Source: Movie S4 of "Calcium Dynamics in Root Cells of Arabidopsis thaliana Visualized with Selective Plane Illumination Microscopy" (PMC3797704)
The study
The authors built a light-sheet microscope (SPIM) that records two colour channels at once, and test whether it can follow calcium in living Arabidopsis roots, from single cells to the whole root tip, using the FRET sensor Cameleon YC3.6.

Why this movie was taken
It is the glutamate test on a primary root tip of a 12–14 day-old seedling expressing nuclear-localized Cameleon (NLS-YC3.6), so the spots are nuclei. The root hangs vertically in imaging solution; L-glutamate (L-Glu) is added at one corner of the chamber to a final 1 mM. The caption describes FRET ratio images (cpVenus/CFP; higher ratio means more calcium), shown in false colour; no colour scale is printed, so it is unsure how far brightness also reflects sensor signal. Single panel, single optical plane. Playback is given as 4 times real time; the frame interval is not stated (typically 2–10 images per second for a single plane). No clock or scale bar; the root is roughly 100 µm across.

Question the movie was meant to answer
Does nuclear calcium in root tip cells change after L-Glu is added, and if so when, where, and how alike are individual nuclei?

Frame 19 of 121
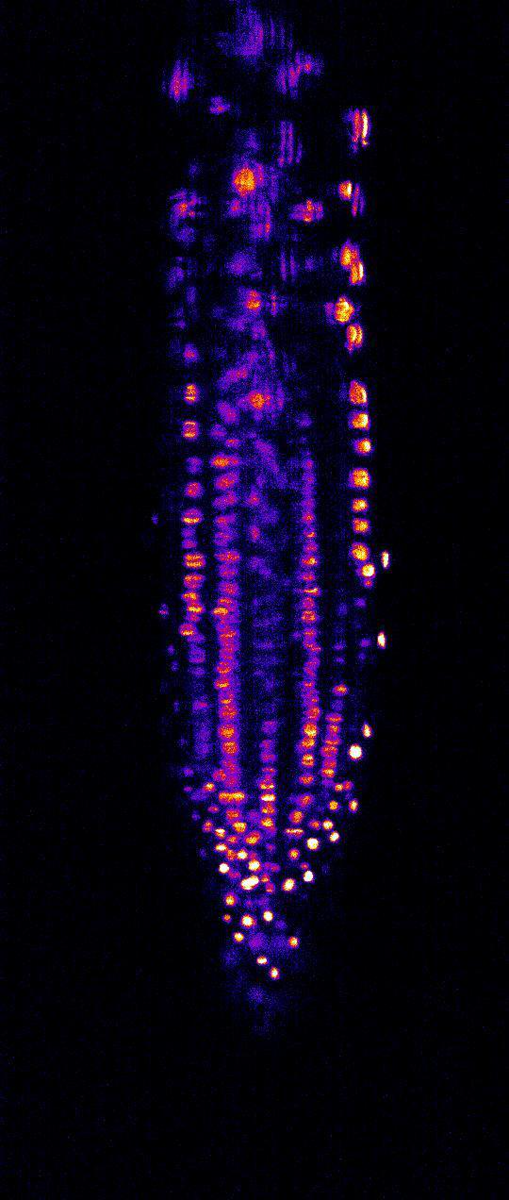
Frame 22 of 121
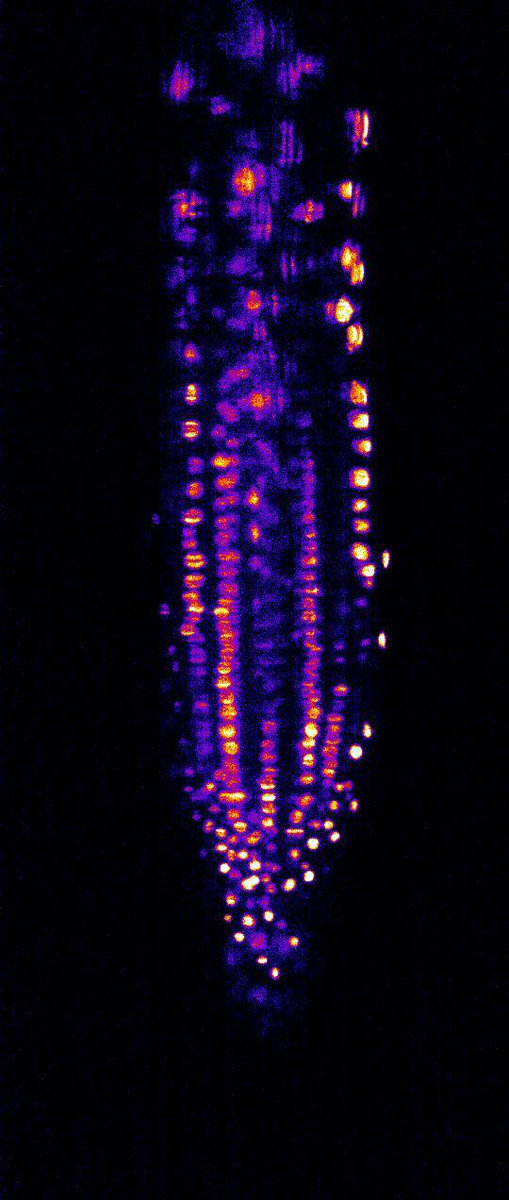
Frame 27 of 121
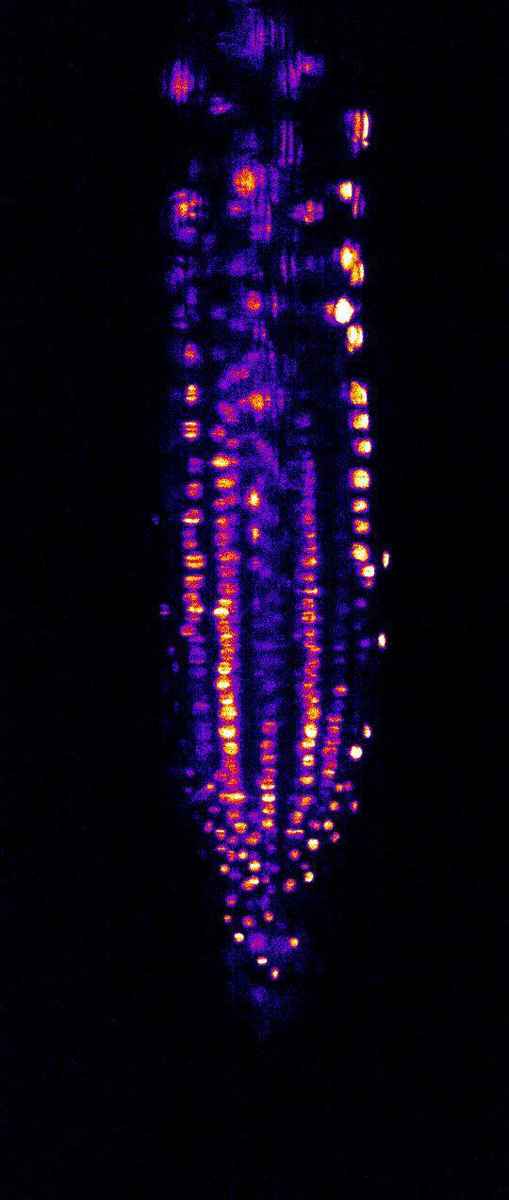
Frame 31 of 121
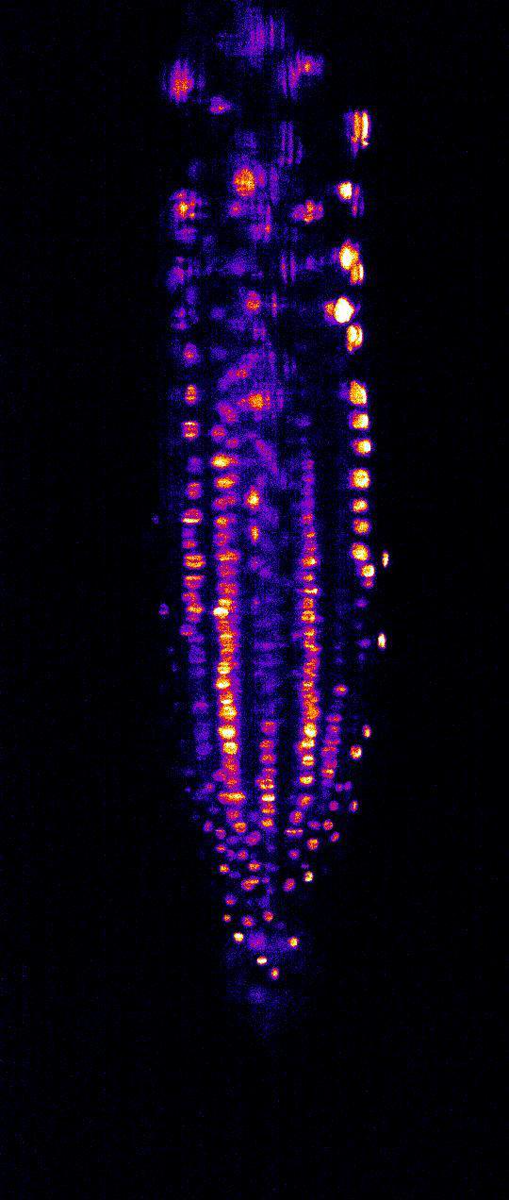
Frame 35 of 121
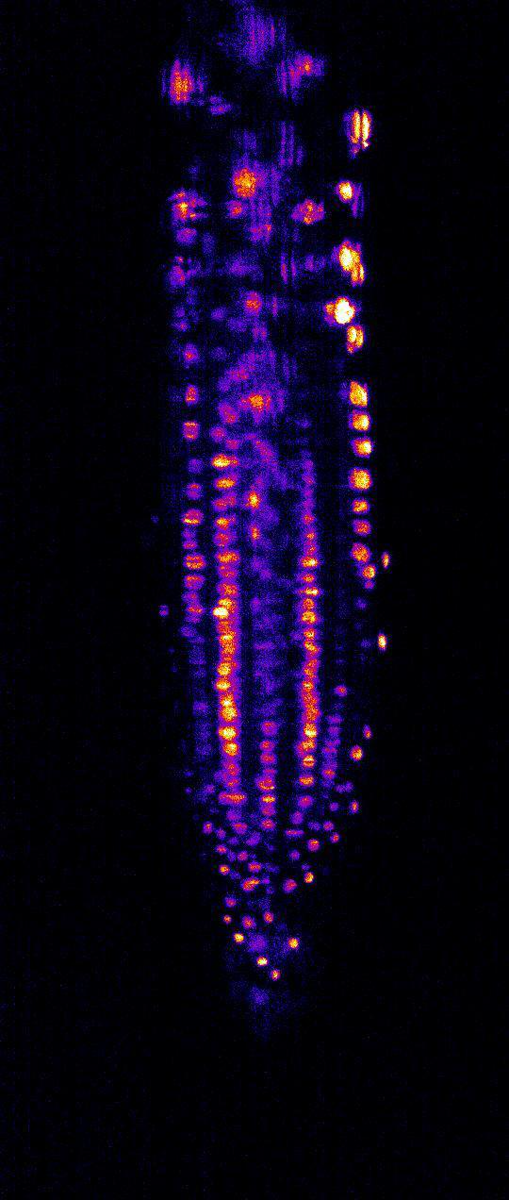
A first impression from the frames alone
Two isolated stele nuclei respond early and strongly among weak neighbours. Seen: both nuclei brighten in place at 19–22, peak near 25 and fade by about 51, while most surrounding stele nuclei gain much less. They lie deep and well above the tip, yet start as early as the middle of the inner files outside them. That does not fit a smooth front of L-Glu moving inward. Inference: they may belong to one vascular file with high GLR expression, or be coupled to the lower meristem or to cells out of plane. Their shared timing and alignment suggest a common identity. A higher sensor level could exaggerate their visibility.

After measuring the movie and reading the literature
Glutamate wakes one inner cell file early
In both Arabidopsis root tips filmed with glutamate, a few cells lined up in one narrow file deep in the core showed a strong calcium rise within about 1-2 seconds of the tissue outside, while the core cells beside them barely responded.

What cannot be tested comes first: no marker shows what these cells are, no mutant shows which channel acts, L-Glu itself was not imaged, and there is one root per sensor.

The two bright stele nuclei are real. They rose by 1.24 and 1.45 of baseline, reached half-rise at frames 22 and 21 and were back by about 51-55. Away from their column, 0 of 16 stele peaks at these heights (y 420-660) rose by more than 0.42. The nuclei stayed in place, and the jolt at frames 11-13 dimmed them and ended before onset. Two nuclei below in the same column respond early but weakly (0.60, 0.53). Several nuclei nearer the tip reach similar values, one as early, so a longer file in S4 is suggestive only.

They do not outrun the tissue outside. At the same height the outer files reach half-rise at 19 and the left inner file at 22. Timing permits inward arrival; the puzzle is the quiet neighbours.

In S6, another root with the cytosolic sensor and L-Glu, the two best hits in a search of the stele fall in one column. File exceeds flanks about four- to fivefold in 3 of 4 windows, one or two frames after outer tissue. The fourth window is silent, and there is a gap within the column. A weak hit in another column also exists.

Under eATP (0 of 2 movies) the sharp contrast is lost. In S5, the same nuclei rise by 0.92 and 1.33 while neighbours rise mostly by about 1.0, with similar half-rise. In S7 file and flanks differ by only 1.1- to 1.3-fold. This is not complete neutrality: the pair is still among the largest absolute risers and peaks early, and the S7 file is ahead of its flanks in size in 4 of 4 windows. The same roots had also already received L-Glu.

The best reading, inferred, is that these cells have greater L-Glu competence than their neighbours. Phloem-pole identity is a lead: GLR channels are reported in phloem and protophloem matures early. A narrow access path for L-Glu, or higher sensor visibility, is less likely but open. Coupling from below is unlikely.

The authors' Fig. 3A displays the nuclei without comment; their plots concern outer nuclei and averages. The nearest opened paper compares glutamate responses among five root cell types without a dedicated stele line. Two likely prior papers were unavailable, so novelty is provisional. The decisive test is repeated L-Glu imaging with phloem and xylem markers, in wild type and glr mutants, with eATP given first in half the roots.

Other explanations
1. Local access of L-Glu along a wall or vascular path one cell wide: about 15%. For: order outer, inner file, stele column fits inward arrival. Against: cells touching the column stay low. Untestable here, as L-Glu is not seen.
2. Higher sensor level or optical visibility exaggerating ordinary cells: about 10%. For: the upper nucleus has the highest stele baseline (78), the S6 file baseline is slightly above its flanks (50-54 v 43-45), and the pair is also among the largest absolute rises under eATP. Against: the lower nucleus (57) matches stele neighbours at 54-57 that rose 0.32-0.36, comparison is relative, and onset is earlier too.
3. Signal climbing from the lower meristem: about 3%. For: the lower nucleus leads the upper by about 0-2 frames. Against: weaker nuclei below in S4; no file response at y 530-600 in S6.
4. Nuclei entering from another plane: about 2%. Against: same nuclei present before and after, stable centroids, smooth time course, repeat with the cytosolic sensor.
The reader's claim that the timing does not fit an inward front is not supported: the timing fits; the low response of immediate neighbours does not.

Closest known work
NEAREST OPENED: PMC7503278 (passages): glutamate on roots with GCaMP3 in five cell types; same stimulus and organ, cell types differ. No dedicated stele line. Left as new: a few cells in a single stele column answering early while their neighbours do not.
PMC3797704 (source, opened): the nuclei are visible in Fig. 3A, uncommented.
PMC9586480 (passages): glutamate triggers GLR3.3-dependent Ca2+ waves and vascular waves in leaves; cites GLR3.3 in phloem. Leaves, 100 mM drops; no root-tip file.
PMC11479355 (passages): GLR review; GLR3.4 at root phloem sieve plates; NES-YC3.6 root-tip imaging cited. Candidate mechanism only.
PMC9828246 (passages): GLR3.3 in sieve elements. PMC12187931 (passages): GLR-dependent wound waves in roots by laser ablation. PMC5762813 (passages): protophloem timing, no Ca2+.
NOT AVAILABLE: PMC3663269 (phloem GLRs) and PMC6955363 (GLR3.3 agonists). A prior report could be there.

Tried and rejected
Nearest-colour decoding fitted poorly on bright pixels because of video colour compression; replaced by red+green inversion. Positive control: on the paper's six outer nuclei it finds rises of 0.30-0.83 at half-rise 19-21; the published maxima reach about 1.6, so absolute sizes are compressed, most in bright nuclei. This could favour dim cells, but dim stele neighbours still stayed low. Automatic tip and width finding failed, so positions in the two roots are not matched by calibrated distance. Rejected: drift, out-of-plane entry, a wave climbing from below. S8 and S9 not opened (eATP volumes); S1-S3 not opened (anatomy).

